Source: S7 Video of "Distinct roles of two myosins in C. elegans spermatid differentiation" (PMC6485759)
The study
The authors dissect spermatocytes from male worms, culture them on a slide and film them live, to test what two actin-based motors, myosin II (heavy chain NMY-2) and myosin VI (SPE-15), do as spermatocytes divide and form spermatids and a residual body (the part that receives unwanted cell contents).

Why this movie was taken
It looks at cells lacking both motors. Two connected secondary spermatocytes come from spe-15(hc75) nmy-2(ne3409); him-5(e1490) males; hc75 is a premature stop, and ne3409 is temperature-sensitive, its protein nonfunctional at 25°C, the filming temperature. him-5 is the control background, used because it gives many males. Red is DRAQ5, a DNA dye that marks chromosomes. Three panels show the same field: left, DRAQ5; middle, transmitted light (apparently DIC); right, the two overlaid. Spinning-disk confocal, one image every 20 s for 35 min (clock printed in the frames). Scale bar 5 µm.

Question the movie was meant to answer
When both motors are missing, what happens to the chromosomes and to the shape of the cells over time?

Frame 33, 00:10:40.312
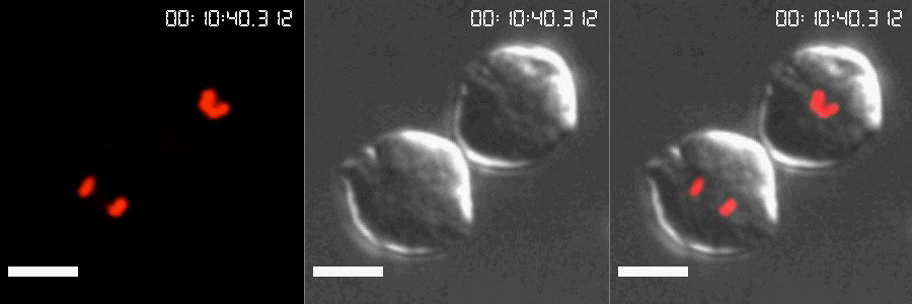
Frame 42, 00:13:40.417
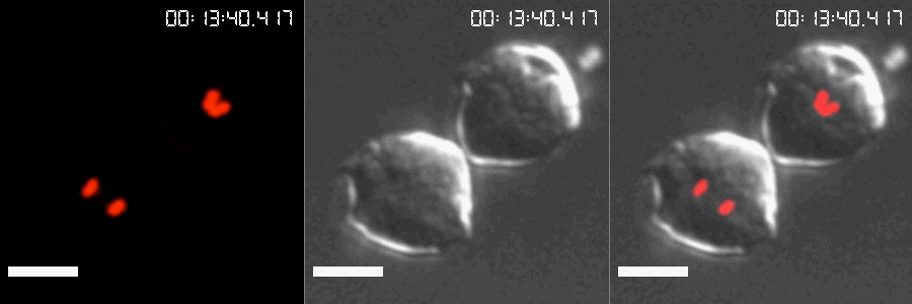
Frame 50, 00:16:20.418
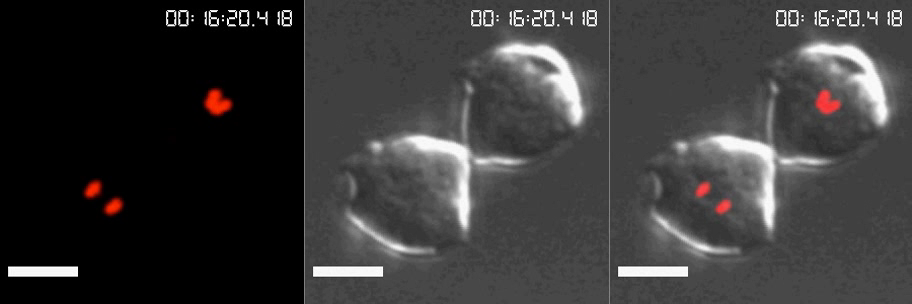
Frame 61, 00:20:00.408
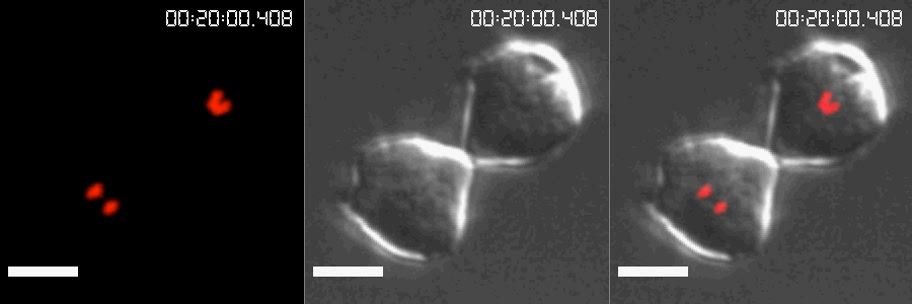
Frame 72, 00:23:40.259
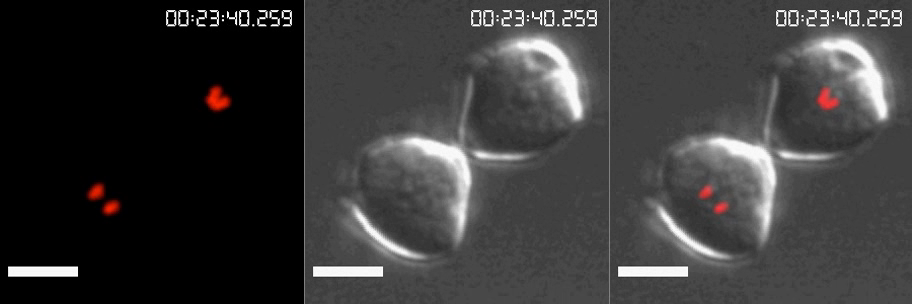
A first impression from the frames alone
The cells' edges become straight and run nearly in line through the contact, like taut cables. Frames: from about 13:40, and most clearly 16:00 to 22:00, the upper cell's side edge lines up with the lower cell's side edge, and the lower cell's top edge lines up with the upper cell's underside, forming an X at the contact. Each cell also has a small knob at the far end of one straight edge, so the edges look strung between the knob and the contact. Knowledge: straight edges meeting at a node suggest balanced line tension. Inference: a continuous cortical structure may cross the connection and carry load without either motor, perhaps from crosslinked actin, another myosin or adhesion. Chance overlap of out-of-plane outlines is possible.

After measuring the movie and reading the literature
Motorless sperm precursors briefly turn angular around their connection
In one filmed pair of sperm precursor cells lacking two actin motors, three of the four cell edges beside the bridge, and one edge away from it, flattened for several minutes and then partly rounded up again; a published still series of the same mutant shows actin along similar edges, but whether these edges pull like cables was never tested.

In worms, two connected secondary spermatocytes normally finish meiosis II by budding spermatids from a residual body. Without myosin II and myosin VI this fails. The first reader saw straight edges forming an X at the bridge and proposed cables under load. The decisive tests of that idea, cutting an edge, imaging actin in 3D in this pair, and removing adhesion, cannot be run from these files.

What is seen, in one pair of cells: three of the four edges at the contact lose most of their curvature and regain much of it by frames 80-106 (A 0.12 to about 0 to 0.12 per um; B 0.17 to 0.05 to 0.14; C 0.16 to about -0.06 to 0.10; an earlier tracing agrees in direction). The fourth edge is too broad to judge. There is no duplication or saturation to explain it.

Two results count against cables. Only one of two edge pairs lines up: the side edges come within a few degrees of parallel, offset by about 0.5 um, but the other pair stays 15-19 degrees apart throughout. And the lower cell's far edge, well away from the contact, flattens in the same period (0.26 to 0.10 per um, then 0.16). The lower cell becomes angular as a whole.

My preferred reading is a failed bud, at about even odds. The lower cell's corners match its chromosome axis within 3-5 degrees, but the upper cell's miss by 23-26 degrees (corners picked by eye), so this holds in 1 of 2 cells. In the nmy-2 single mutant, 1 of 2 flanks passes through straight as a bud forms; the other does not. Hanging between sticky points on the slide remains a serious rival and predicts the far-edge result equally well.

The source paper prints this pair in Fig 2E, with the X visible. S2B Fig shows another pair of the same genotype stained for F-actin: actin rises over 5-20 min, lines straight or concave edges, is bright at the contact and fills pointed corners. Its '100%, n=10' is the authors' count for the general pattern, not for straight edges. So actin is present along such edges, but it covers much of the cortex. The passages read mention only the block to budding. S4 Fig has no double mutant.

Motor-free actin contraction by anillin is known in vitro. What is new here is only the timing, reversal and alignment numbers for one pair. Cause and mechanism are untested, and nothing is claimed beyond these two cells and the pictured pair.

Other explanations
(1) Load-bearing cable running through the bridge without either motor, about 10%. For: A-C near-parallel in frames 50-61 and 65-71; SiR-actin is bright at the contact in S2B. Against: B-D off by 15-19 deg throughout; A-C offset about 0.5 um; flattening at an edge away from the contact; S2B actin coats much of the cortex, not discrete cables. Force untested. 
(2) Edges hanging between points stuck to or pressed by the slide, about 25%. For: sealed coverslip, L-15 plus serum; knobs could be attachment points; far edge flattens too, which this predicts equally well; pole match poor in upper cell. Against: it partly reverses with no change of position. Adhesion untested. 
(3) Optical or focus effect, about 10%. For: single plane, Z refocused by hand, tracings differ by up to 0.1 per um. Against: gradual change in several edges, and actin-marked angular outlines in S2B. The A-C alignment itself could be chance. 
(4) Other, including volume change or residual temperature-sensitive NMY-2 or HUM-8 activity, about 5%.

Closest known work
Nearest, opened: PMC6485759 (the source). Same pair in Fig 2E and same genotype with actin in S2B; it already pictures angular cells with actin-lined edges. Left as new: only the measured time course and reversal, and the alignment numbers, in one pair. PMC8319318 (opened, passages): anillin contracts actin bundles without motors in vitro; same idea, no cells of this kind. PMC11040104 (opened, passages): worm class VI myosins SPE-15 and HUM-8; says a SPE-15 null has gross defects of residual body and budding, and that HUM-8 also exists; nothing on this double mutant in the passages. Not opened, abstracts only: PMC7546906, PMC6857588 (myosin II and plastin in worm embryo cytokinesis), PMC8021524 (review).

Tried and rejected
Whole-outline segmentation of the main movie failed. Frame-difference activity by angle was confounded by clock digits and debris. The upper cell's far edge could not be traced reliably. S9, the best-matched control, could not be opened (limit); Fig 2G stills used instead. Searches on shape mechanics and meiosis II actin found nothing on this shape. My first version treated the flattening as lying beside the contact; the far-edge test made me withdraw that and lower the cable and novelty estimates.

